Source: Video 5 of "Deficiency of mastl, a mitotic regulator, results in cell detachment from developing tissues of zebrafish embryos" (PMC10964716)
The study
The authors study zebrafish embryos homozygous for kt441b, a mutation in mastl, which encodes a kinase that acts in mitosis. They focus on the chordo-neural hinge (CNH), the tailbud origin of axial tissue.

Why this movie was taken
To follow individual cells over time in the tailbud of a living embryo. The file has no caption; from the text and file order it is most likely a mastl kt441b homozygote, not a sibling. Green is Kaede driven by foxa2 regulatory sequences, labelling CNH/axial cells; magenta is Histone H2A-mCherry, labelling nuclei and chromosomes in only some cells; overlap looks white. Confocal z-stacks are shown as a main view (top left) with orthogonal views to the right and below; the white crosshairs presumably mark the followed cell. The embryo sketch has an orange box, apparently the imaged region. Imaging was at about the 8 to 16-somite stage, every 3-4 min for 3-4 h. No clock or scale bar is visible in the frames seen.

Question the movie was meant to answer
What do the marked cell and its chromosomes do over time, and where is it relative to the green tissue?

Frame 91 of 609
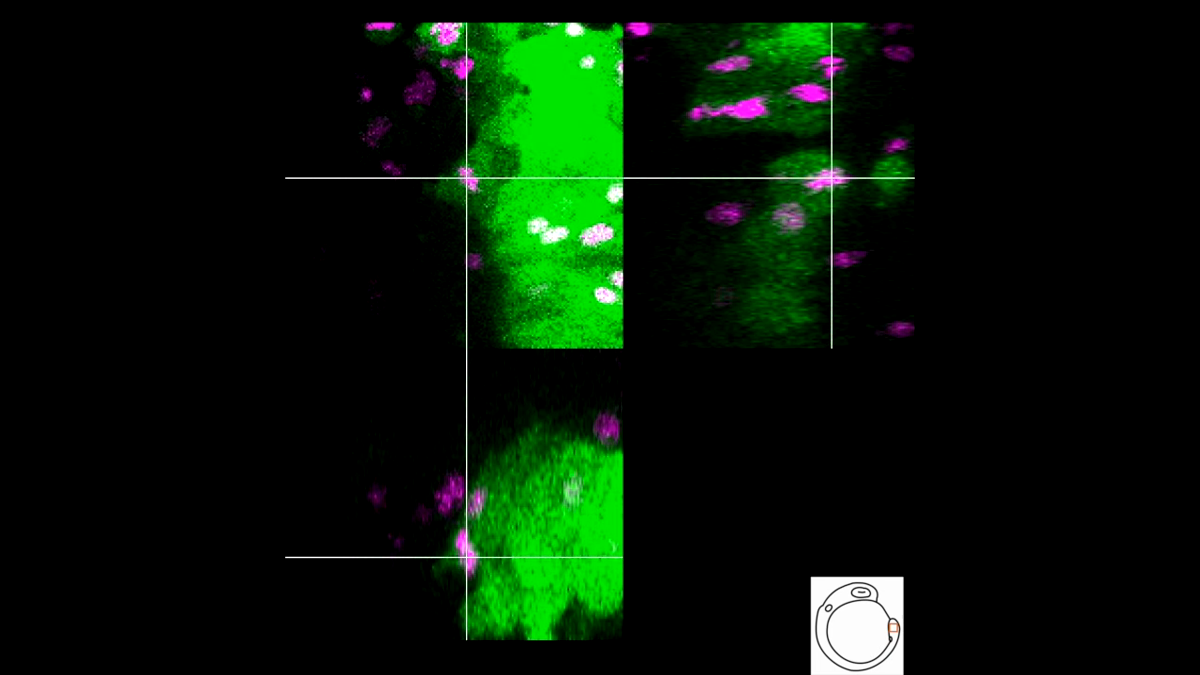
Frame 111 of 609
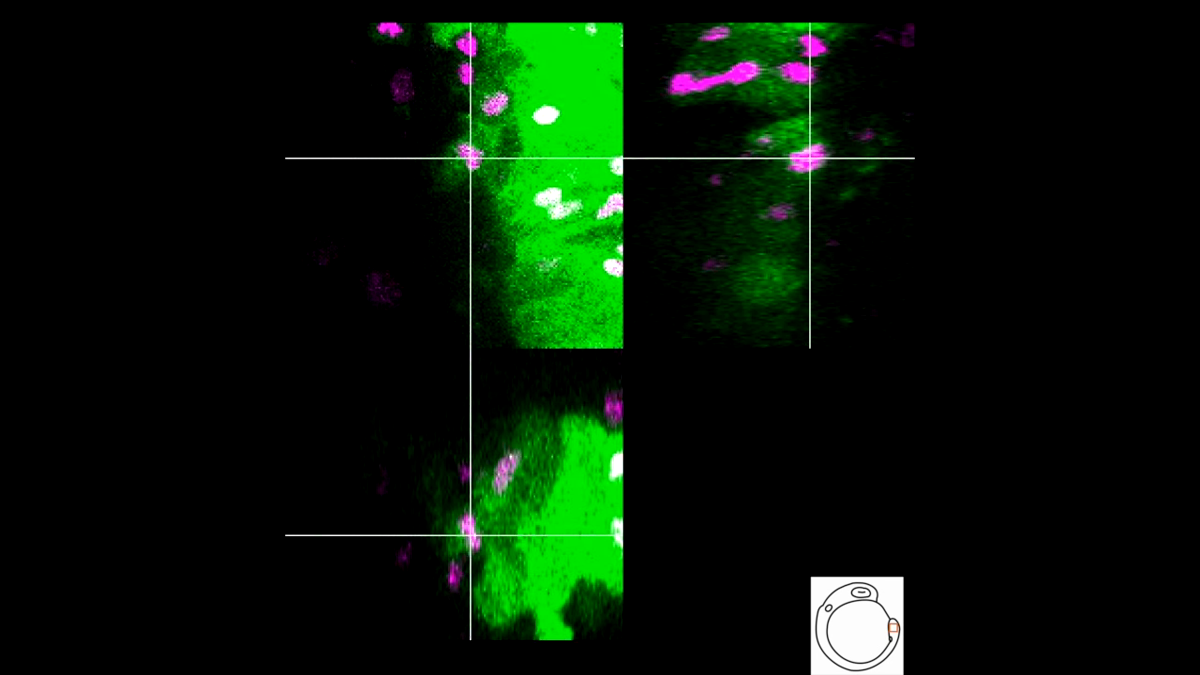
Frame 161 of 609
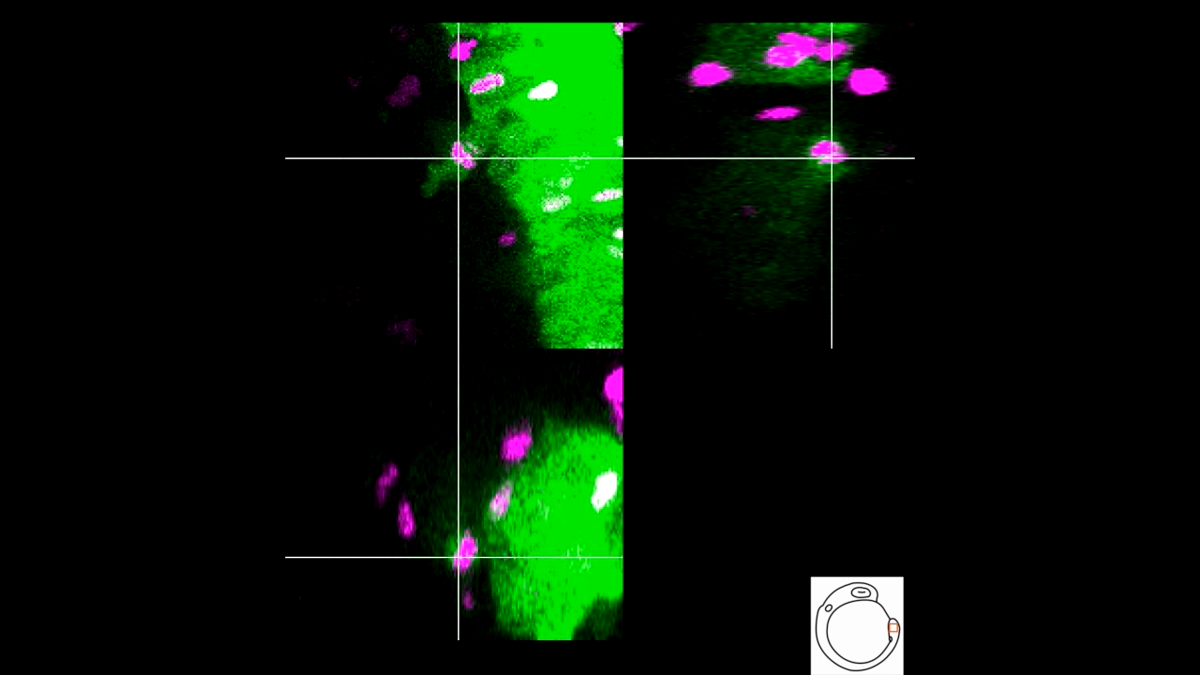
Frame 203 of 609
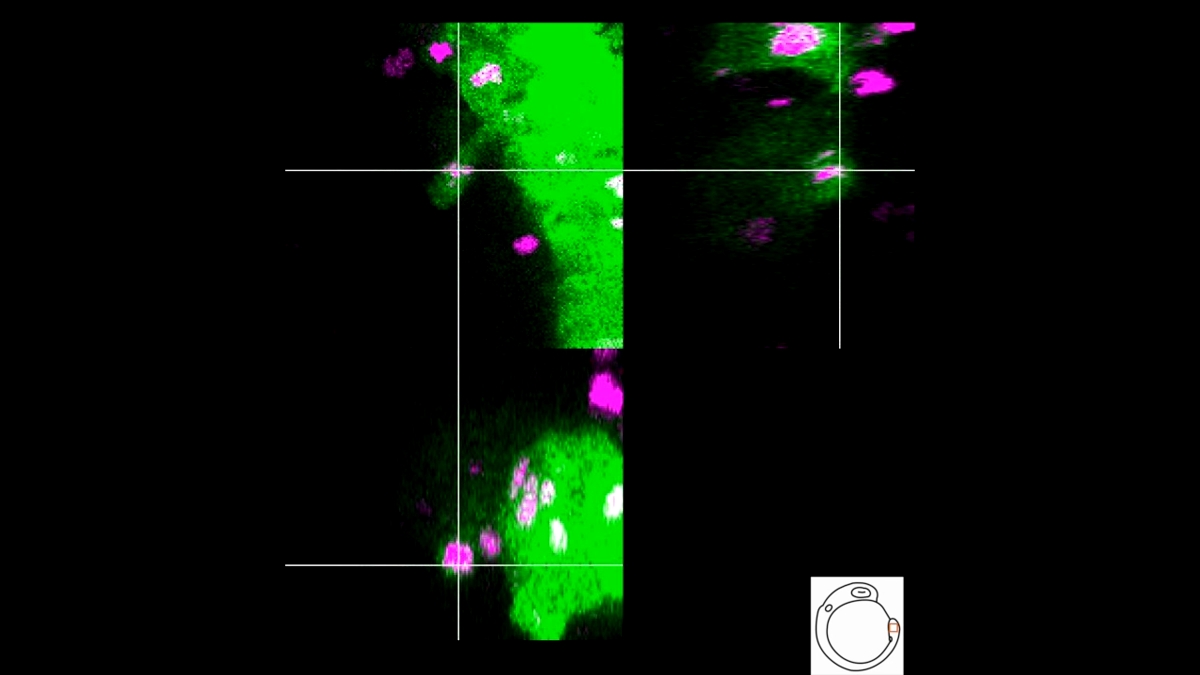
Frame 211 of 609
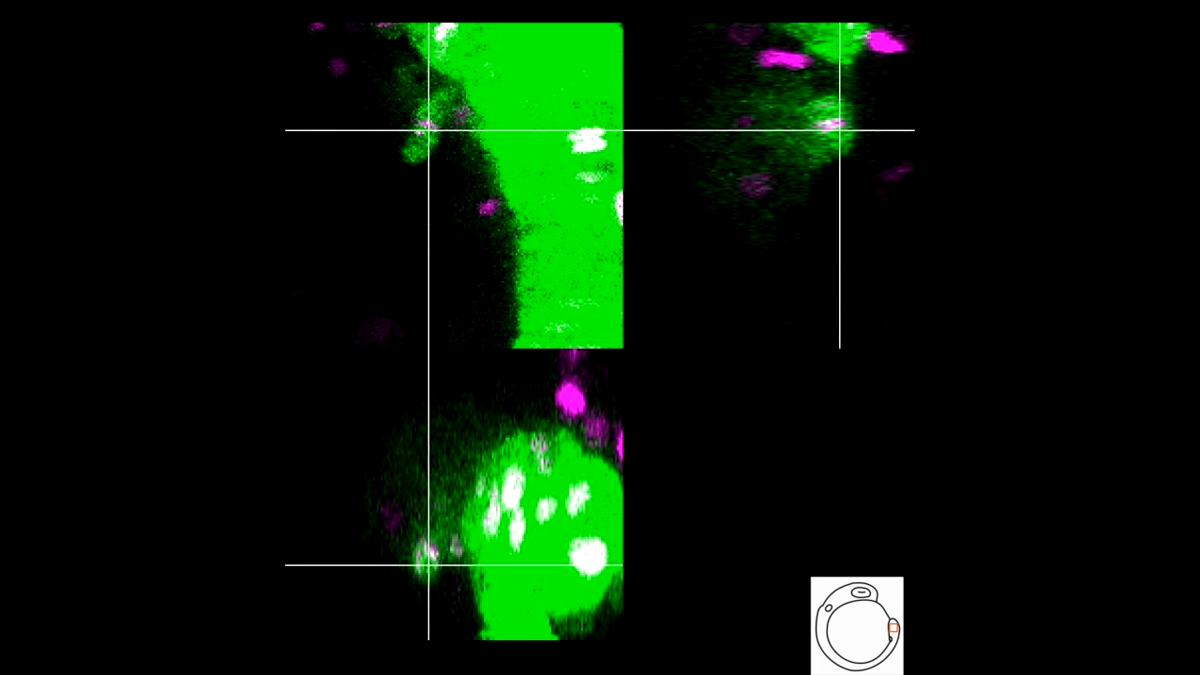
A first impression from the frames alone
Very long plate-like stage followed by slow, unequal-looking chromosome separation. The followed cell's chromatin narrows into a compact bar from about frames 61-69. It keeps that form while tilting until about frames 190-203, roughly 40-50 min if ten frames equal one 3-4 min step. A smaller second set then appears along the stretched cell body and moves away slowly, with chromatin pieces between and beside the two masses around frames 224-251. Losing restraint of PP2A-B55 predicts early or disordered mitotic exit, so a long hold before anaphase is not the simplest expectation. It could reflect chromosomes that never attach stably and keep the spindle checkpoint active, or Cdk1 substrates only partly phosphorylated. A flattened interphase nucleus early in the bar stage would shorten the estimate, and there is no sibling control here.

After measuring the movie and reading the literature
Mutant zebrafish cell stalls before splitting its chromosomes
In a zebrafish embryo lacking the mitotic kinase Mastl, one followed tailbud cell keeps its chromatin in a bar shape for roughly 40 minutes or more and then pulls it apart messily; the authors already measured this kind of delay in 18 mutant cells and appear to show this same cell.

This concerns one cell in one embryo. Two tests the claim needs are missing or failed. No envelope, spindle or kinetochore label exists, so the start and cause of the hold cannot be tested. And shape alone does not identify a metaphase plate: 45-62% of measurements on neighbouring nuclei are as elongated.

What is seen is as follows. The movie holds 61 time points, each repeated for ten frames. The chromatin of the followed cell is broad and irregular at first. At frame 65 it narrows in the main view, at three of four thresholds. By eye it remains a compact, tilting bar for 12-14 time points, 36-56 minutes without lost time. The change is much weaker in the orthogonal views, and several middle time points lie close to the early values. A second chromosome set appears at frames 195-205, ragged masses lie in a stretched cell at frames 225-245, and daughters are apart by about frame 255. Unequal size is an impression: the area ratio reverses by frame 285.

The time is probably underestimated. Fig. 5D appears to show this cell, with its first panel 94 minutes before segregation. Matched by eye, about 28 minutes are lost at joins between acquisition blocks, giving about 60-76 minutes from bar to segregation.

The finding is in the source paper. Sixteen of 18 mutant cells but none of 10 sibling cells took more than 30 minutes from prometaphase to anaphase onset (my reading of Fig. 3B and S2); the means are more than 84 and 15 minutes. The paper describes two unequal clumps and chromosomes left in the plate, with aberrant segregation in all 12 traced detached cells. The sibling control the reader missed is there.

The delay is not a new surprise either. Mouse fibroblasts without Mastl show somewhat prolonged mitosis although their checkpoint is poorly maintained under poisons; human cells without MASTL destroy cyclin B1 inefficiently. The reader's mechanisms are untested here and in the source.

Other movies add little: of two other mother cells, neither can be timed. Video4 repeats the same mother, Videos 2 and 3 share one already compact at the start, Video6 is too short, and Video1's cell does not divide.

I give 85% to a real prolonged metaphase-like state in this cell and about 10% to a flattened nucleus or late prophase during much of the bar stage. Nothing is left as new, so interest is low.

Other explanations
(a) Flattened interphase nucleus or late G2/prophase for much of the bar stage: about 10%. For: elongated neighbours, no envelope marker. Against: compact bar without a visible break before segregation, and delays of this size in the paper's mutant cells.
(b) Frame-rate or join artefact exaggerating time: about 2%; missing time at joins lengthens the true interval.
(c) Different cell tracked before and after: about 3%; crosshairs jump, but the crops in Videos 4 and 5 match to t22.
Mechanisms, if the delay is real, all untested: checkpoint kept on by poor attachment; slow cyclin B1 destruction (PMC4400591); cohesion loosening during the hold (PMC3149067, abstract only). In mouse fibroblasts without Mastl the checkpoint is set up but poorly maintained under poisons (PMC5025047), which speaks against a simple strong checkpoint arrest.

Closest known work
Nearest: PMC10964716 (source, opened): same phenotype, experiment and apparently the same cell; nothing is left as new.
PMC5025047 (opened in passages): Mastl-null mouse fibroblasts have somewhat prolonged unperturbed mitosis, poorly aligned chromosomes and bridges; differs in the modest delay and failed cytokinesis.
PMC4400591 (opened in passages): MASTL RNAi in human cells gives bridges, inefficient cyclin B1 destruction, possible late separase activation; the authors read exit as premature.
PMC7605441 (opening of abstract only): chromosome errors after Mastl loss.
PMC3149067 (opening of abstract only): extended metaphase arrest leads to uncoordinated chromatid separation; not mastl.
Yu 2004, Burgess 2010, Voets and Wolthuis 2010, Alvarez-Fernandez 2013 are cited by the source for the delay; not opened.

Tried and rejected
Aspect ratio as proof of a metaphase plate: failed its control, 45-62% of neighbour measurements are as elongated. Threshold 0.6: early and bar stages overlap. Timing by frame count alone: likely joins hide time. Inequality from single-plane areas: ratio reverses by t28. Video1 as mitotic control: its cell does not divide. Videos 2, 3, 6 for duration: cut off at the start. Pixel subtraction of Video4 from Video5: not clean (3.7-4.8 before t23, 7-9 after); identity rests on matching crops.

